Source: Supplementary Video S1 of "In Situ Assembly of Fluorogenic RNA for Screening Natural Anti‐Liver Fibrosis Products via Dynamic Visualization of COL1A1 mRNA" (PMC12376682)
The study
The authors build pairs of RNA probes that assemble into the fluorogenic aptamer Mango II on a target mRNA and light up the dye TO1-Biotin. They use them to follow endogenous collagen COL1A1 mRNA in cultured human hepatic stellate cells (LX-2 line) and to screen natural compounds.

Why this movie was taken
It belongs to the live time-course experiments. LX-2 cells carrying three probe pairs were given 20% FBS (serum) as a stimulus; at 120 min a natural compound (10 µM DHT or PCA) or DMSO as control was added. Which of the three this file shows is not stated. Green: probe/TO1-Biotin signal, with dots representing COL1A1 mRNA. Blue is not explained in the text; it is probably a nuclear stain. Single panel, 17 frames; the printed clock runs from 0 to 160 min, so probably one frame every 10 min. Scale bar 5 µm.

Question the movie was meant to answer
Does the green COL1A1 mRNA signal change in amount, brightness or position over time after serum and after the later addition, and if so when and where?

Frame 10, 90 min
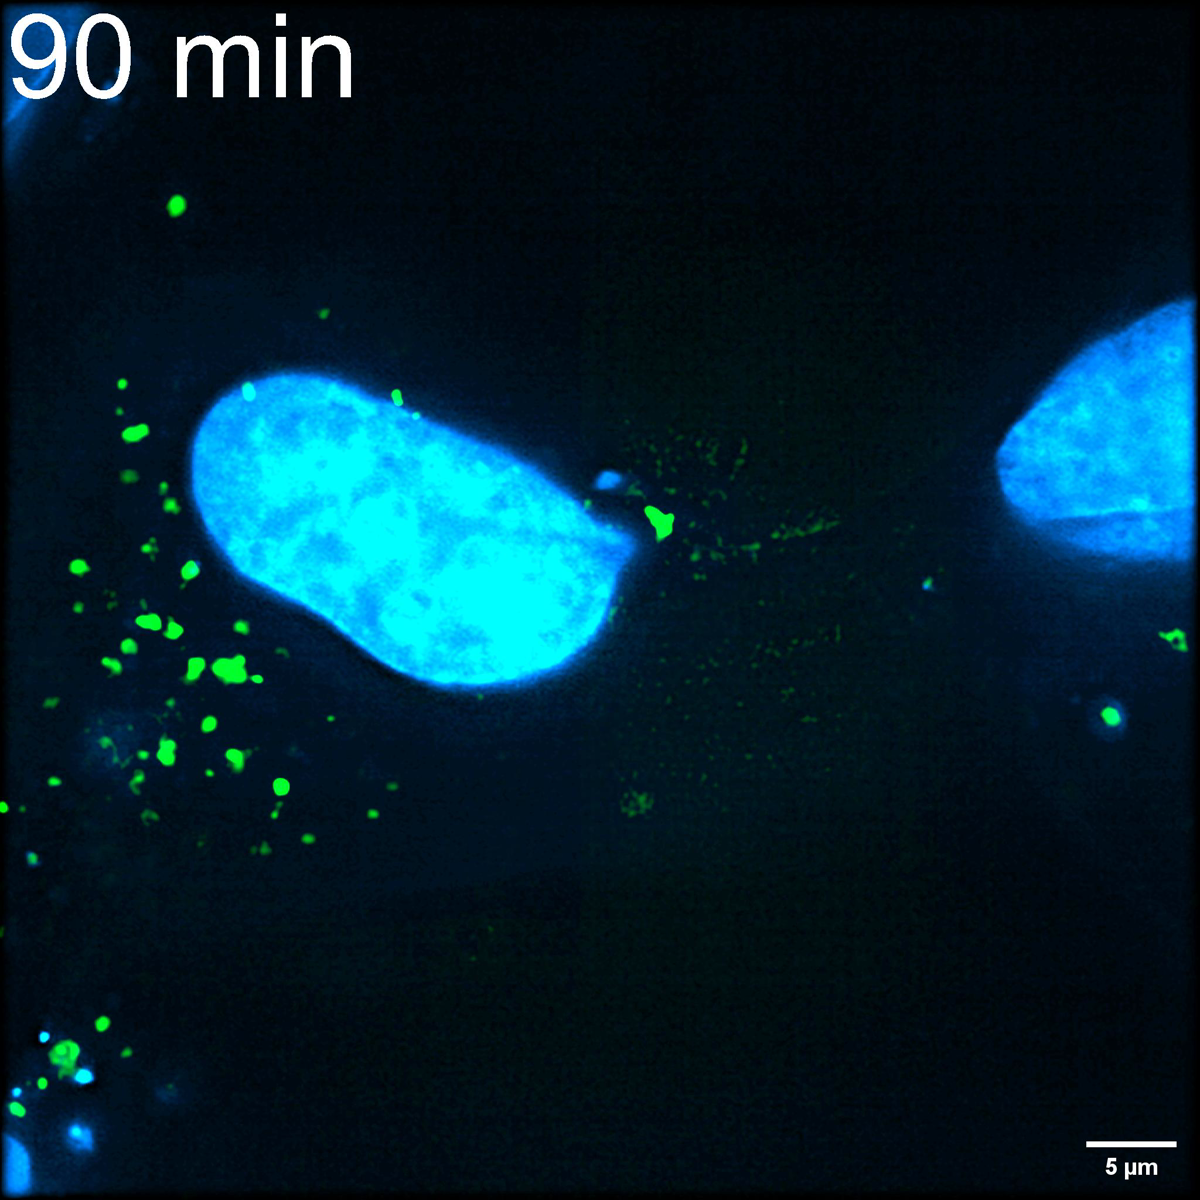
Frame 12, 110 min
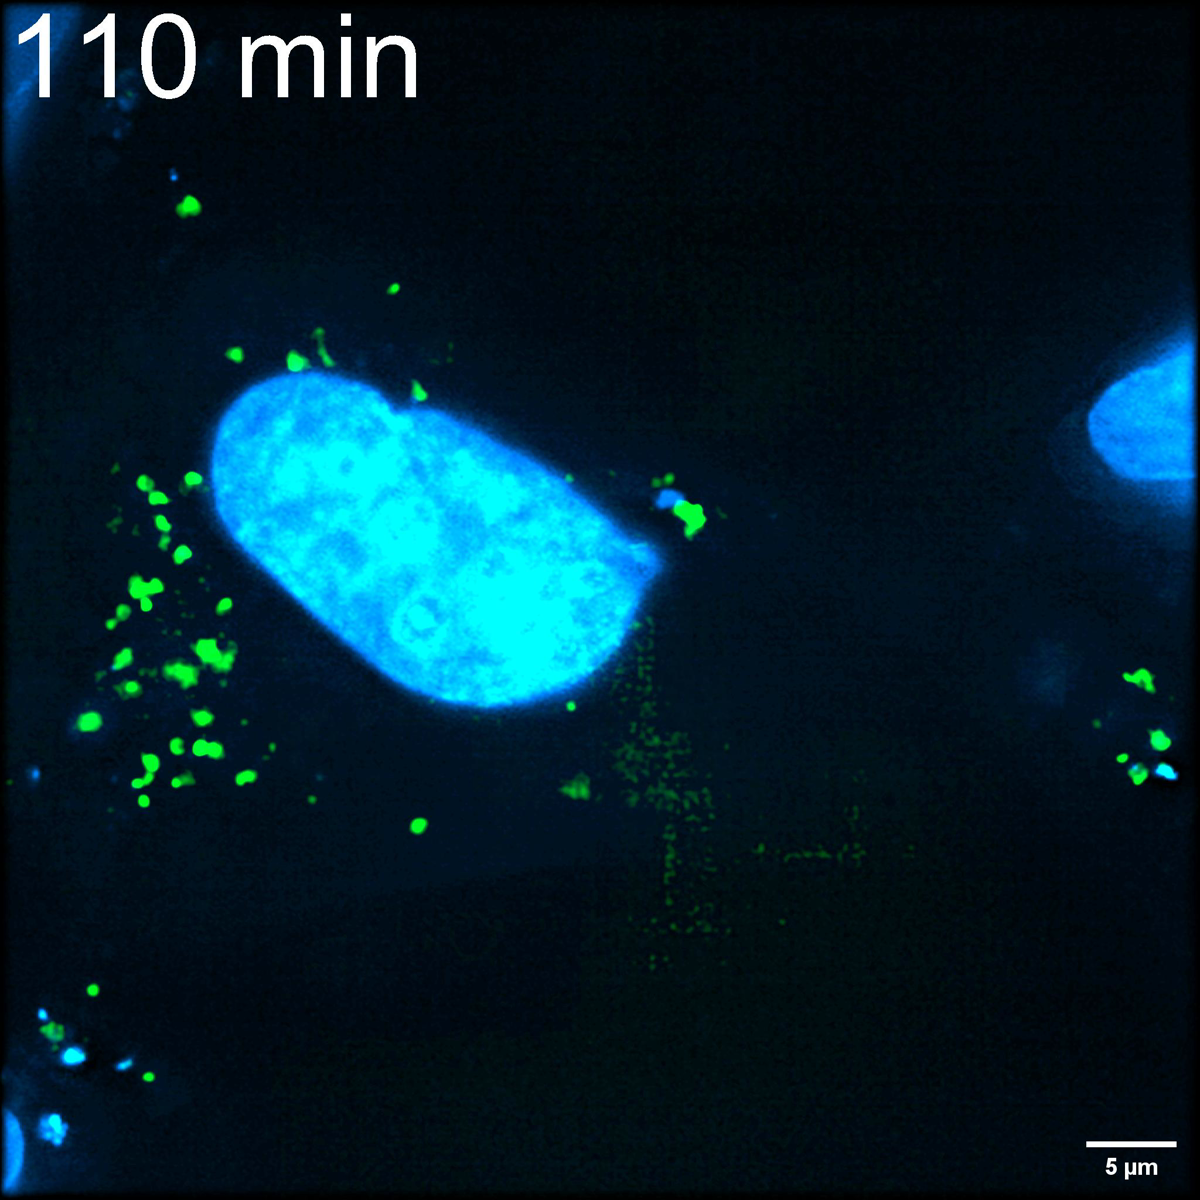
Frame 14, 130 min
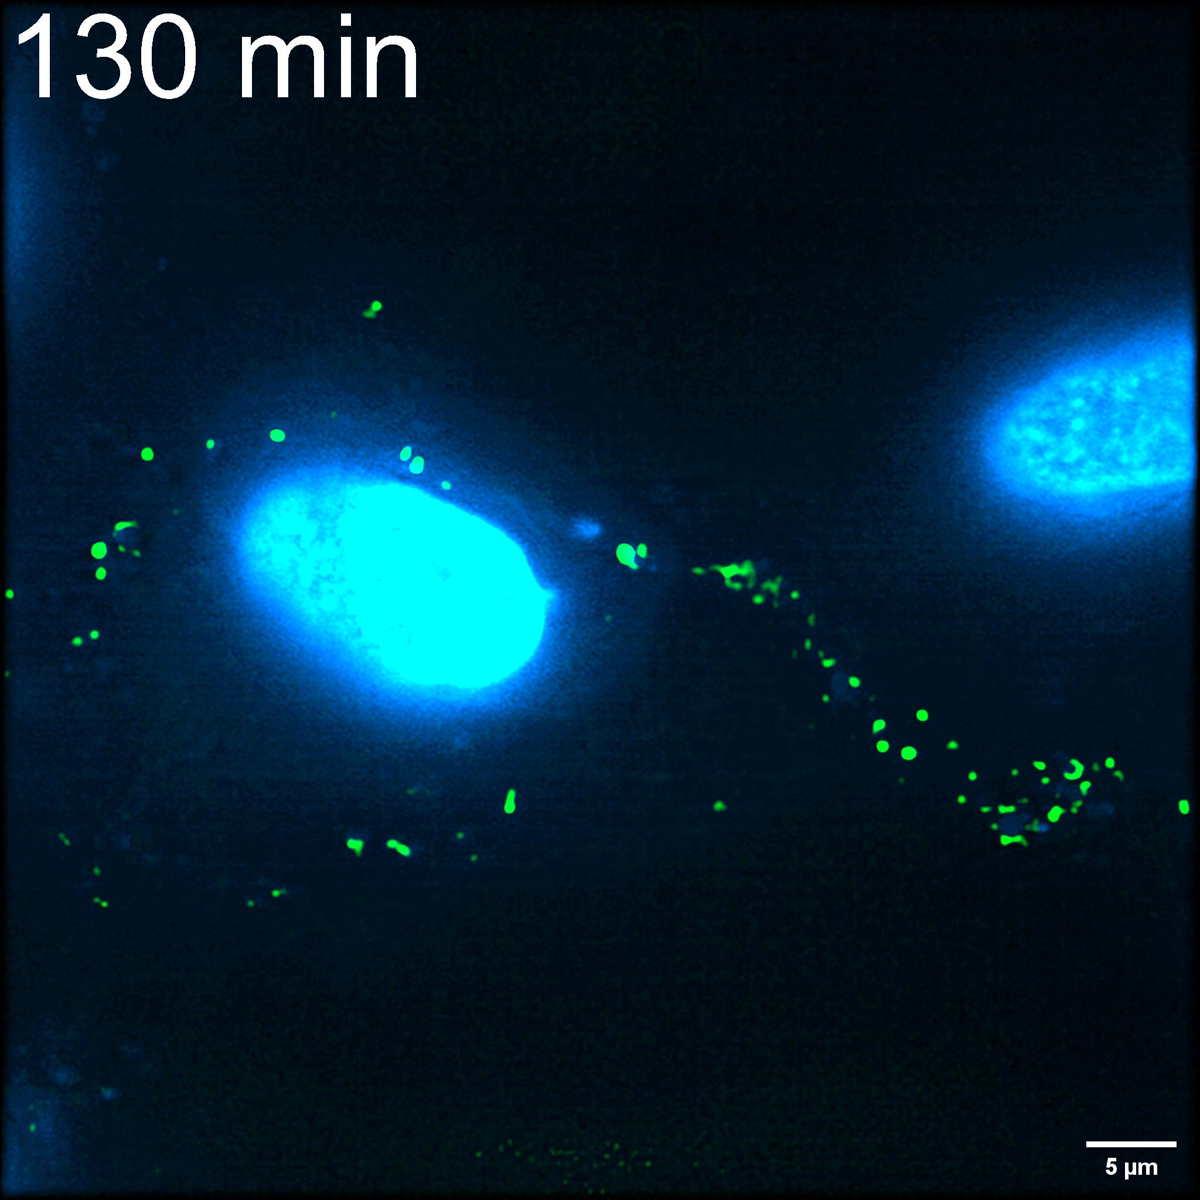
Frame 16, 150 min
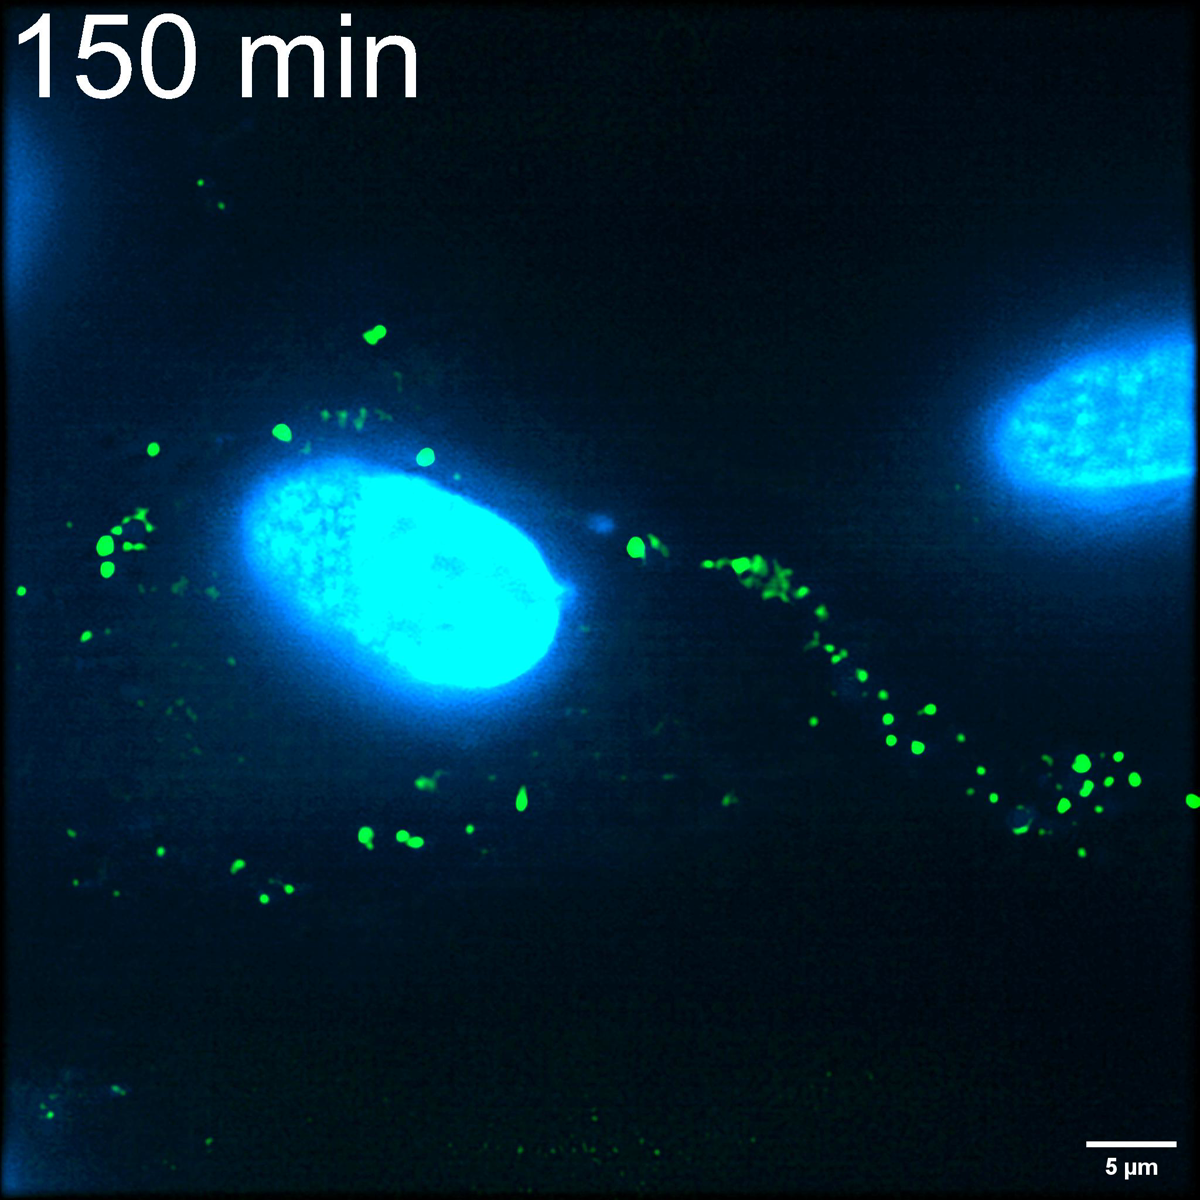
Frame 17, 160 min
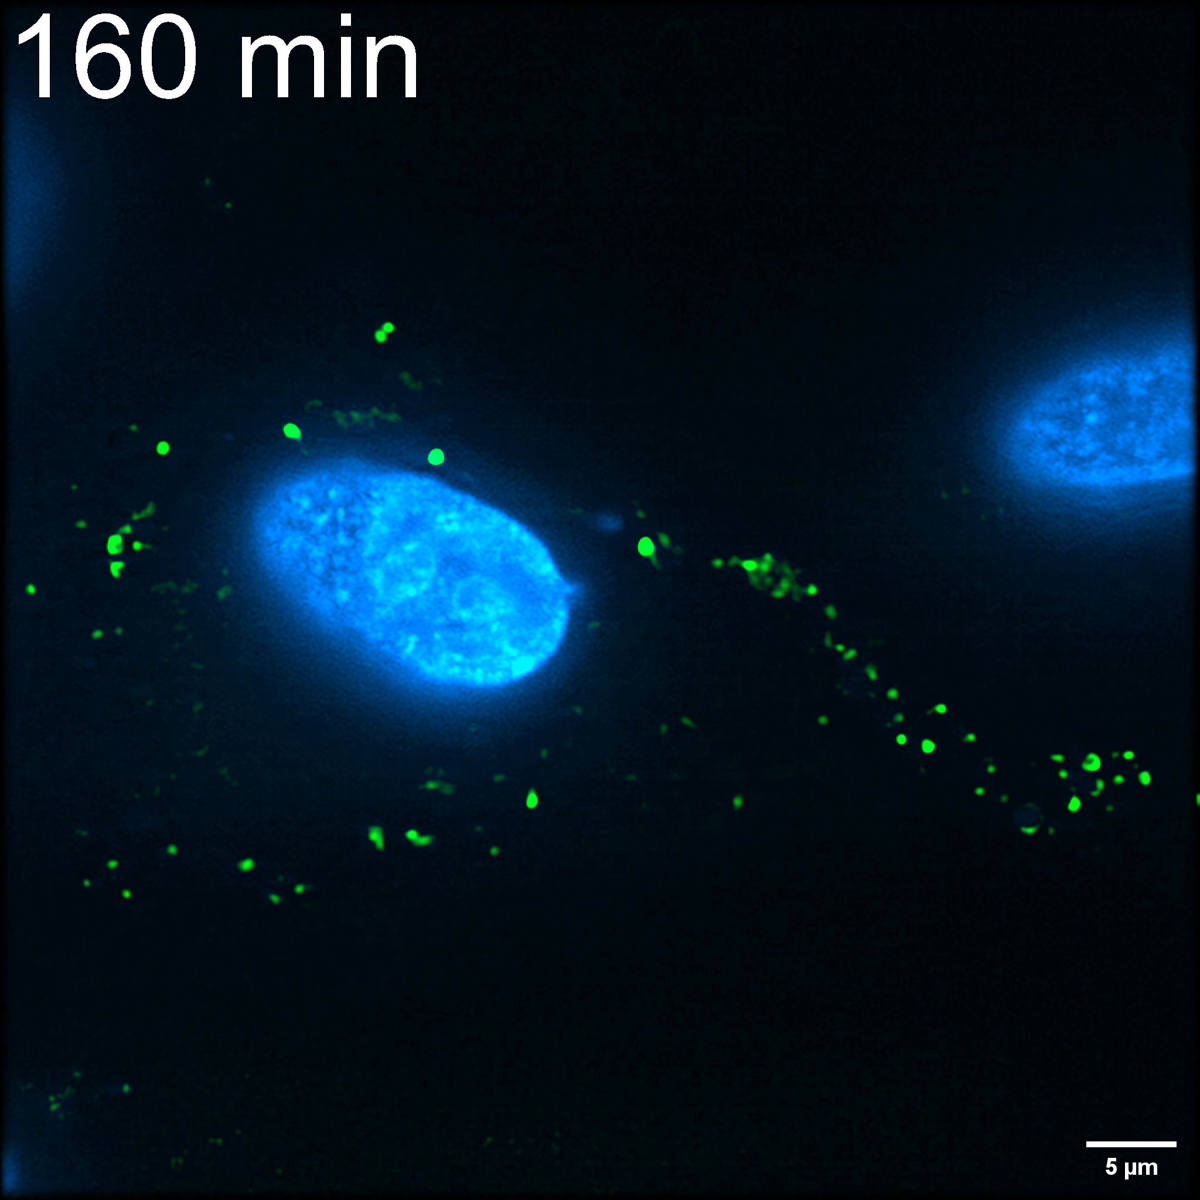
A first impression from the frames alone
A beaded curved trail of probe puncta appears in one interval, then stays in fixed order: migrasome/retraction-fibre or process cargo?. Seen: at 130 min a narrow file of small puncta starts as a clump near the nuclear beak, thins, curves, and ends in a broader group; the order persists to 160 min. If the trail is shifted back by the roughly 5-6 µm field jump, most of it would fall in an area that was imaged and nearly empty at 120 min, so the jump alone did not bring it into view. A new focal plane remains the likeliest cause. Inference: a bead-like, static file with some ring or crescent bodies suits cargo in a thin process, but also vesicles on a retraction fibre at the substrate. In other cells, migrasomes form on such fibres and can carry mRNA. If so, collagen transcript or probe would be leaving the cell, a loss from the perinuclear pool that is not degradation.

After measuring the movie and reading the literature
Dot trail is a refocused slice of cytoplasm
The curved line of glowing dots that seems to appear at 130 minutes comes into view when the microscope shifts and refocuses, and it lies over the dim bodies of two neighbouring cells, not on a fibre left on bare ground.

What cannot be tested comes first. This is one trail in one movie, without z-stack, membrane marker, lysosome marker or scrambled probe. Its place in depth and the identity of its dots are therefore inferred.

The trail itself is real. Its area holds 4-5 spots at 110-120 min and 31-35 from 130 to 160 min; 28 spots pair between each two successive frames, with median residuals of 1-2 px, although a few move or fail to pair. The first reader was right that the field jump alone does not explain it: shifted back, the narrow file lies wholly inside the earlier field, where it was not visible. For the distal group this is weaker, since up to 38% may have been outside.

A focus change does explain it. In this interval the bright core of the central nucleus shrinks by 31% while its dim halo widens from 16 to 106 px; the five preceding frames stay at 16-19 px. A gain change cannot shrink the core and enlarge the halo. Dots left of the nucleus fall from 56 to 19, and a new arc appears beneath it. Spot matching is less decisive, as earlier intervals also match poorly.

The idea of migrasomes on a retraction fibre needs the dots to lie beyond the cell. At 130 min, 35 of 35 lie on background above the 95th percentile of cell-free points at equal distance from a nucleus. The counts are 32 of 33, 28 of 31 and 18 of 32 later; the last, dimmer frame is the weakest. Before the halo existed, at 120 min, all 24 to 35 testable back-shifted positions lay on cytoplasm-level background. Smoothed images show a bridge between the two cells there. Bare substrate is thus unlikely; vesicles on or under the cells, or at their contact, are not excluded.

Two faint blue bodies beside trail dots are not bleed-through, and similar bodies sit earlier in the right cell. After 4 h of probe transfection, endolysosomes or lipoplexes are the simplest identity, but untested.

The paper mentions no trail. Its three Fig. 5B cells show none, though cropped tightly; Fig. 4D shows peripheral dots to be common. The nearest paper, on mRNA-carrying migrasomes, already covers the general idea, so nothing is left as new. The useful residue, for this cell only: loss of perinuclear dots after 120 min cannot be read as mRNA loss, because the plane changed.

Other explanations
1. Migrasomes or vesicles on a retraction fibre on bare substrate: about 4%. For: beaded, static, median diameter 0.56-0.63 µm (saturated display). Against: 35 of 35 puncta over cytoplasm-level background at 130 min, and the same region was cytoplasm at 120 min; no retreating edge seen. Vesicles beneath or on top of the cells: a further 10%, not excluded.
2. Cargo along a microtubule bundle, thin process or the contact line between the cells: about 50%, compatible with the best explanation. For: narrow curved file from the beak; background slightly higher on the upper side. Against: no marker; a bundle and a contact line cannot be told apart.
3. Real outward transport in 10 min after the addition: about 4%. Against: simultaneous field jump, defocus and loss of puncta elsewhere; nearly static for the next 30 min.
4. Reconstruction or compression artefact: about 2%. Gridded specks at 80-110 min are such artefacts, but trail puncta keep place and shape over four frames.

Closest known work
PMC8026638 (opened) is the nearest for the first reader's idea: L929 migrasomes on retraction fibres carry mRNA (30% SYTO 14-positive) and can transfer Pten. Same: RNA-positive beads. Differs: WGA label and purified vesicles there; no membrane marker and cytoplasm-level background here. Nothing is left as new.
PMC7660134 (passages opened): mRNAs in protrusions via LARP6; COL1A1/COL1A2 mRNAs were enriched in cell bodies of many lines.
PMC7062757 (passages opened): genetically encoded Mango II arrays; beta-actin mRNA at the cell edge.
PMC9371900 (passages opened): iPepper probes; warns of false positives from nonspecifically attached probes.
PMC5431543 (passages opened): molecular beacons, no close match.
PMC4893818, PMC9452499 (not opened, abstracts): nutrient- and microtubule-dependent lysosome positioning.
One search for LX-2 migrasomes gave no match.

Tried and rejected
Searched for a faint out-of-focus precursor with a trail-shaped mask at 60-120 min; none convincing, positive control strong. Search maxima at 100-120 min lay at the shift limits towards the nuclei and were discarded.
At 5x gain saw only gridded specks and streaks near the beak at 90 min, judged artefacts.
Spot matching as a focus test: weak, because earlier intervals match poorly too.
Single-threshold nuclear area was replaced by five thresholds, since it could reflect display scaling.
Box background was replaced by a per-punctum test matched for distance to the nucleus, since halo could mimic cytoplasm.
Total green area not used: dominated by saturated nuclei and rescaling at 160 min.

